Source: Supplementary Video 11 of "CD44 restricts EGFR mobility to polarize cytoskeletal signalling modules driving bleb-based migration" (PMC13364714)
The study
The authors squeeze A375M2 human metastatic melanoma cells to a height of 3 µm between surfaces coated with PLL-g-PEG so that they adhere poorly. Such cells can push out one long, lasting protrusion, a leader bleb, joined to the cell body at its base and ending in a tip. The authors film membrane receptors and actin to learn how these blebs are organised.

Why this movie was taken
It is a photobleaching (FRAP) experiment on one live confined cell expressing EGFR-GFP, a fluorescent growth factor receptor. Two small spots, one near the bleb base and one near the tip, are bleached at the same time; white circles mark them. There is one panel, from a laser scanning confocal. Colour shows EGFR-GFP intensity, from black and purple (low) to pale yellow (high), with a scale bar of values from 2 to 378. The printed clock runs from -5 s to 29 s; negative times are presumably before bleaching. Scale bar 10 µm.

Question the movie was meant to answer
What happens to EGFR-GFP fluorescence in each of the two spots after bleaching, and how do the spots compare?

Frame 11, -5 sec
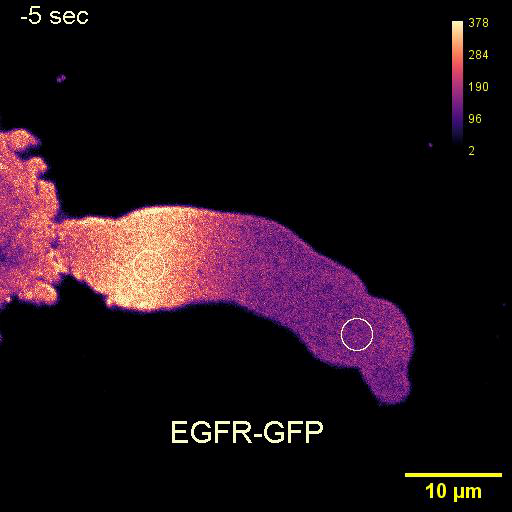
This melanoma cell, squeezed to 3 µm and poorly attached, has pushed a leader bleb roughly 40 µm long out of a cell body that still carries several small blebs along its edge. In such blebs, pressure from the contractile cell body drives the membrane outward; in other work, cortical actin flows from the tip toward the neck, where myosin II is concentrated [PMC4522647]. EGFR spans the plasma membrane, so it can diffuse laterally unless it is clustered, or hindered by or bound to the cortex beneath.

Before bleaching, the receptor is already polarised: EGFR-GFP peaks about 8-10 µm beyond the neck, then falls over roughly 8 µm to a low, fairly even level out to the tip, about 2.5 times dimmer. Cortical flow could sweep receptors back, or the base could trap them. Extra membrane folding is a less likely cause, because in another movie of this study a general membrane marker, CAAX-eGFP, lies nearly evenly along a leader bleb. The gradient alone does not show immobility, because diffusion would probably need many minutes or longer to even out a bleb this long.

The bleach tests local mobility instead. Each spot is about 3 µm wide, one on the EGFR peak and one in the dim outer bleb, so freely diffusing receptors should refill them within seconds to tens of seconds, whereas trapped ones would leave a lasting dark patch. Neither spot is bleached yet.

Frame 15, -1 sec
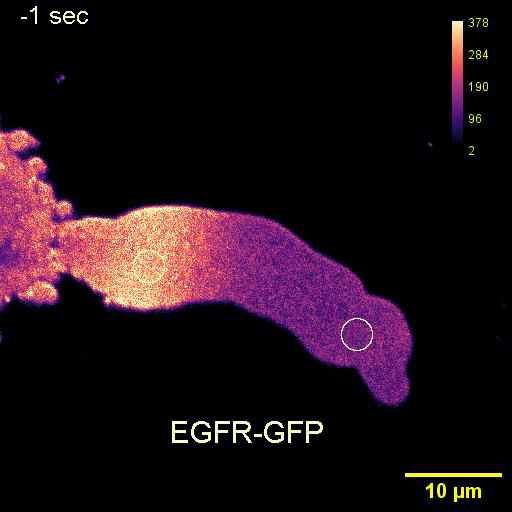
The cell body is still contractile and under pressure: within about 3 s it pushes out a new bleb roughly 2 µm across, right beside the leader bleb's neck. The bleb first shows as a small bulge at -4 s and is rounded by -1 s. Blebs expand this fast when membrane peels off the cortex, or the cortex breaks locally, and cytoplasm rushes in. The new bleb carries EGFR-GFP at about the cell body's level, so receptor probably comes along with the membrane that supplies it.

The leader bleb, by contrast, keeps its outline, and its receptor gradient stays in place, with the fall-off beyond the base holding its position. Over a few seconds this fits either a slow steady state, with receptors still moving individually, or trapping. Neither spot is bleached yet, and both hold steady apart from noise, giving a stable baseline for judging the bleach and any refilling.

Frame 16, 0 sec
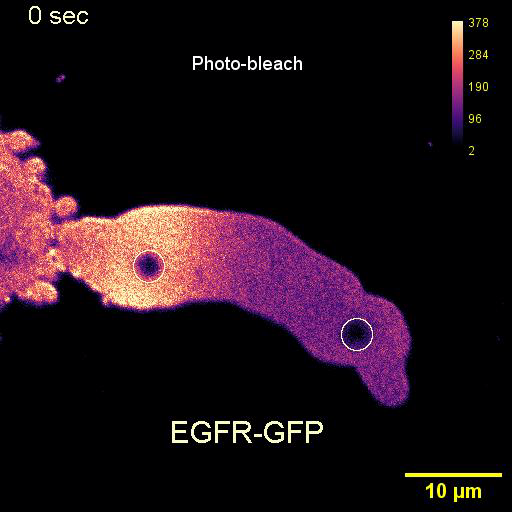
The laser has now destroyed the GFP on most receptors in both spots at once. The receptors presumably remain in the membrane, unlit, so any returning signal should come mainly from unbleached EGFR-GFP moving in from around each spot. At the base, signal falls from near the cell's maximum to a low level at the centre. The tip spot goes nearly black, but it started much dimmer, so the two recoveries must be compared relative to each spot's own starting level.

The base hole has a dark core and a graded rim inside its circle. Receptors may already have exchanged across the edge during the bleach, but a soft-edged laser spot would look the same, so this frame alone cannot show mobility.

The receptor gradient outside the spots and the leader bleb's shape persist, so the bleach caused no obvious damage. Beside the neck, the new small bleb is still swelling and rounding up, so pressure keeps driving its membrane outward.

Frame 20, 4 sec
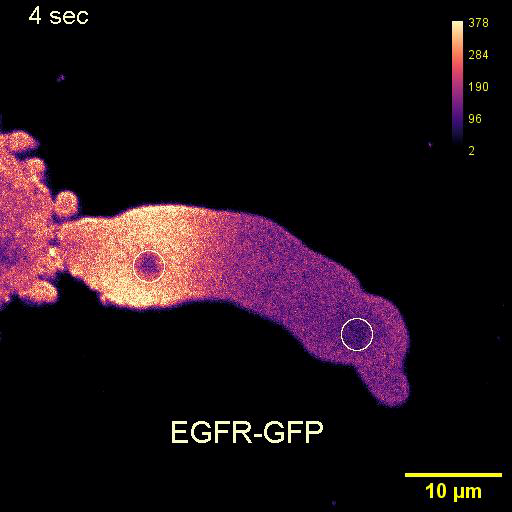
EGFR is moving within the bleb membrane at both ends, and faster at the tip: unbleached receptors are entering each spot and mixing with the bleached ones. By 4 s the base spot has regained about a quarter of the signal it lost, while the tip spot has regained just over half, each measured against its own starting level and its own surroundings. The two spots were bleached almost equally deeply, and the gap is well beyond the noise of the dim tip, so the difference is real in this cell.

The dark core at the base shallows and softens from all sides while staying within about 0.1 µm of its original place, as expected of diffusion. Cytosolic GFP would probably have filled the spot in under a second, so this pace fits a membrane protein.

Because receptors at the base are exchanging while the steep gradient persists, wholesale immobilisation there now looks unlikely. Slower exchange at the receptor-rich end instead suggests that something there hinders EGFR, such as transient binding or crowding by the cortex. A slower or trapped fraction remains possible.

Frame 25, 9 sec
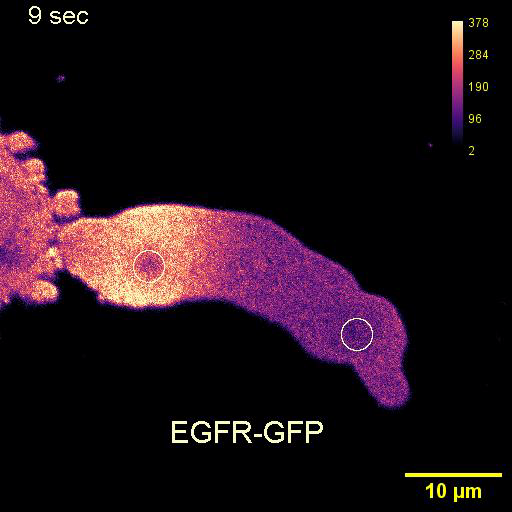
EGFR keeps exchanging between each spot and the membrane around it, with the tip still well ahead. By 9 s the base spot has regained about half of its lost signal and remains visibly dimmer than its receptor-rich surroundings, whereas the tip spot has regained about 80%.

The base refills at the pace of a diffusion coefficient of roughly 0.06 µm²/s, and the tip at roughly 0.2 µm²/s. In ordinary CHO cell membranes, EGFR-GFP moves at about 0.07-0.11 µm²/s [PMC6650801], so receptor at the base is not unusually stuck; the tip is the freer end, perhaps because its cortex is sparser.

The base hole fades in place. Since the bleach, small bumps on both edges of the bleb have crept about half a micrometre toward the neck, but the hole has moved no more than about 0.1 µm along the bleb, so receptors do not appear locked to whatever carries the bumps. Mobility like this should blur the gradient's steep fall-off within minutes, so weak, reversible retention or a partial barrier probably maintains it.

The small bleb beside the neck turns from round to boxy with little further growth, perhaps because its cortex is reassembling.

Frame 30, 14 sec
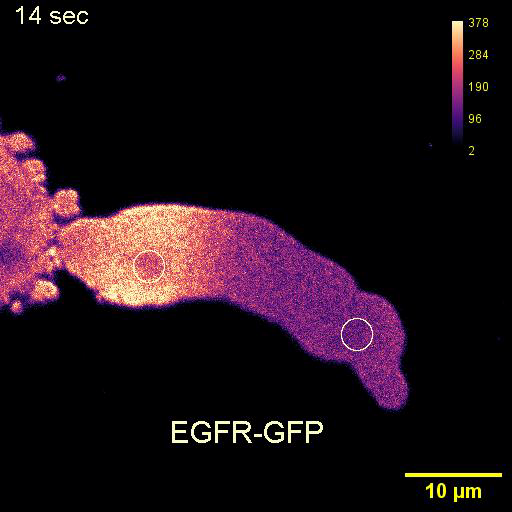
EGFR keeps mixing into the base spot, but more gradually. The base rises from about half to about two-thirds of its lost signal between 9 and 14 s, and its edge blends further into the receptor-rich membrane around it. Slowing is expected of diffusion, because the difference in lit receptors that drives net entry shrinks as the spot fills. A remaining deficit at 14 s therefore does not yet show a trapped fraction; only a lasting plateau would.

The tip spot has regained about 90% and is almost indistinguishable from its dim surroundings, so most receptor there is mobile. Its lead over the base persists after allowing for its lower starting level. Slower exchange at the base would fit reversible retention, perhaps by the cortex, by other membrane proteins anchored to it, or by crowding.

Meanwhile, the cell body pushes out another bleb, about 1 µm wide, on the opposite side of the neck from the earlier new bleb. It emerges around 12 s, showing that pressure is still high enough to detach membrane or break through the cortex there.

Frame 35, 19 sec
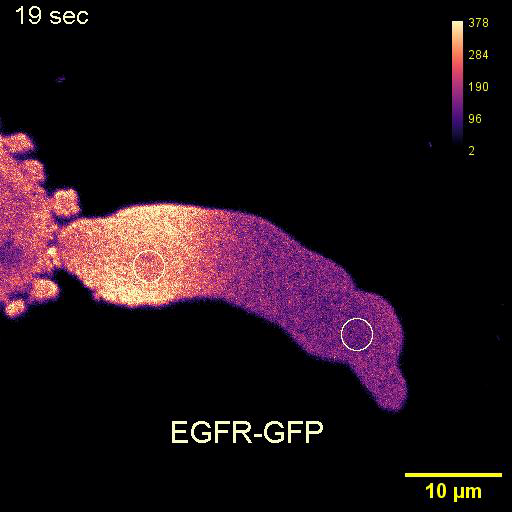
EGFR keeps trickling into the base spot, now slowly. From 14 to 19 s the core brightens only a little, leaving a shallow, blurred dip that is still centred in its circle and still dimmer than the receptor-rich membrane around it. Because the signal is still inching up, this looks like the late tail of diffusive exchange, though a small, slowly released fraction could produce a similar tail.

The tip spot matches its dim surroundings to within noise and shows no clear further change, so receptor exchange there is probably nearly complete. The steep fall-off beyond the base also stays in place, so receptors that are individually mobile still coexist with a stable pattern along the bleb.

The youngest bleb on the cell body continues to lengthen, from roughly 1 to nearly 2 µm, and carries EGFR-GFP with it. Pressure is still driving local membrane expansion there, while the leader bleb itself barely changes shape.

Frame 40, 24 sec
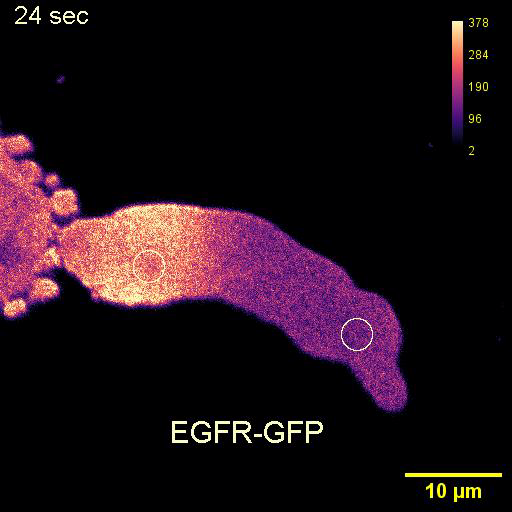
EGFR exchange at the base has slowed to near the noise: from 19 to 24 s the spot gains only a few per cent, leaving a faint, blurred dip still centred in its circle and about a fifth of the bleached signal still missing. A small bound fraction could cause this, but diffusion alone is enough. In a sheet of membrane the last deficit fades only roughly as 1/time, and at the 0.06 µm²/s or so that fits the earlier recovery, a spot this size would still lack about a quarter of what it lost at 24 s. So the dip is not evidence for trapped receptors.

The tip spot, more than 90% recovered, stays level with its dim surroundings as far as noise allows, and the receptor gradient holds its position.

The cell body's cortex probably gives way at another point: a new bleb appears at about 21 s beside the boxy one, on the side away from the neck, and rounds up to just over 1 µm by 24 s. It starts dim and brightens as it grows, probably as more receptor-bearing membrane enters the focal plane. Pressure therefore persists, while the leader bleb broadly keeps its shape.

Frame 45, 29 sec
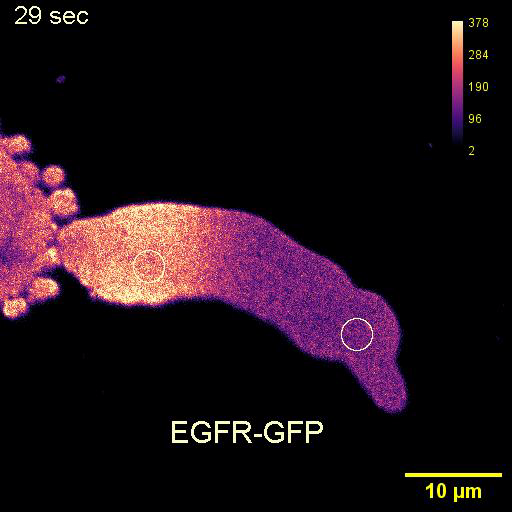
EGFR at the base has by now largely exchanged with its surroundings, regaining about 85% of the lost signal; from 24 to 29 s the faint dip shallows only slightly and stays centred in its circle. The tip spot has recovered completely to within the noise. Most receptors are therefore mobile at both ends, but those at the base have moved about three times more slowly throughout. A small bound pool at the base cannot be separated from the slow tail of diffusion within 29 s, and none is needed to explain the curve.

The receptor-rich base still gives way to the dim outer bleb at the same place. Receptors are thus concentrated there without being frozen, and they exchange more slowly where they are most concentrated. That favours reversible retention or a partial barrier at the base, though this experiment cannot name the molecule responsible.

The cell body's newest bleb swells from just over 1 to about 2 µm, mostly by 27 s, then slows, probably as local pressure is relieved or cortex begins to reassemble. Its EGFR-GFP now matches the cell body's level.

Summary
This confined melanoma cell keeps a long leader bleb inflated, probably by contractile pressure, and its EGFR stays polarised. EGFR-GFP peaks about 8-10 µm beyond the neck and falls over roughly 8 µm to a low level that continues to the tip. After both spots were bleached at 0 s, unbleached receptors refilled them from the surrounding membrane, faster at the tip. At 9 s the base spot had regained about half of its lost signal and the tip spot about 80%. By 29 s the tip had recovered fully and the base about 85%, leaving a faint dip. Individual receptors therefore move over seconds while the overall pattern persists, which suggests reversible retention or a partial barrier at the base rather than freezing.

The cell body meanwhile pushed out new blebs at about -4, 12 and 21 s. The leader bleb remodelled slightly over the whole movie: the side of its tip drew in by about 1-1.5 µm, while its terminal lobe lengthened by about 1 µm.

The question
EGFR-GFP recovers in both spots, and clearly faster at the tip. Relative to each spot's own baseline and surroundings, half of the lost signal returns in about 4 s at the tip and about 9-10 s at the base; recovery at 4, 9, 14 and 19 s is roughly 55, 80, 90 and 90% at the tip against 27, 50, 65 and 75% at the base. These curves correspond to diffusion of roughly 0.2 and 0.06 µm²/s. Both spots were bleached to a similar fraction, and the difference exceeds the noise, so the tip's dimness does not explain it. Most receptor is mobile at both ends, and the remaining dip at the base fits slow diffusion without an immobile pool. This is one cell, read from displayed intensities; curves from many cells are needed for general half-times and mobile fractions.

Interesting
First, bumps and shoulders on both edges of the bleb move about 1.2-1.6 µm toward the neck between 0 and 28 s, roughly 3 µm/min. The bleached hole at the base moves no more than about 0.1 µm along the bleb in the first 14 s. EGFR probably slips past a flowing cortex. In another movie of this study, labelled actin flows toward the neck at about 6 µm/min. Confidence is moderate to high that receptors do not travel with the edge features, and moderate that these report cortex. Filming actin during FRAP would test it.

Second, EGFR peaks well beyond the neck, and exchanges more slowly there than at the tip. Simple sweeping should pile receptors at the neck, and other movies of this study argue against it: EGFR stays enriched toward the base after jasplakinolide, which the authors report leaves the distribution intact. CAAX-eGFP is nearly even along a bleb, so folded membrane is also unlikely. After CD44 depletion, the one cell shown lacks the base peak and refills faster than its control. CD44-spectrin "picket fences" slow other receptors in endothelium [PMC7548125], so a CD44-dependent fence could hold EGFR here. This movie does not image CD44. Bleaching base and tip in the same CD44-depleted cells, with wild-type CD44 or a form that cannot bind the cortex added back, would test it.

Third, the leader bleb's neck narrows from about 5.8 to 4.7 µm at its thinnest as nearby blebs form. This might reflect increasing contraction there, which could also limit receptor exchange with the cell body. Confidence is moderate for the narrowing and low for the cause. Myosin imaging, myosin inhibition and bleaching across the neck would test it.

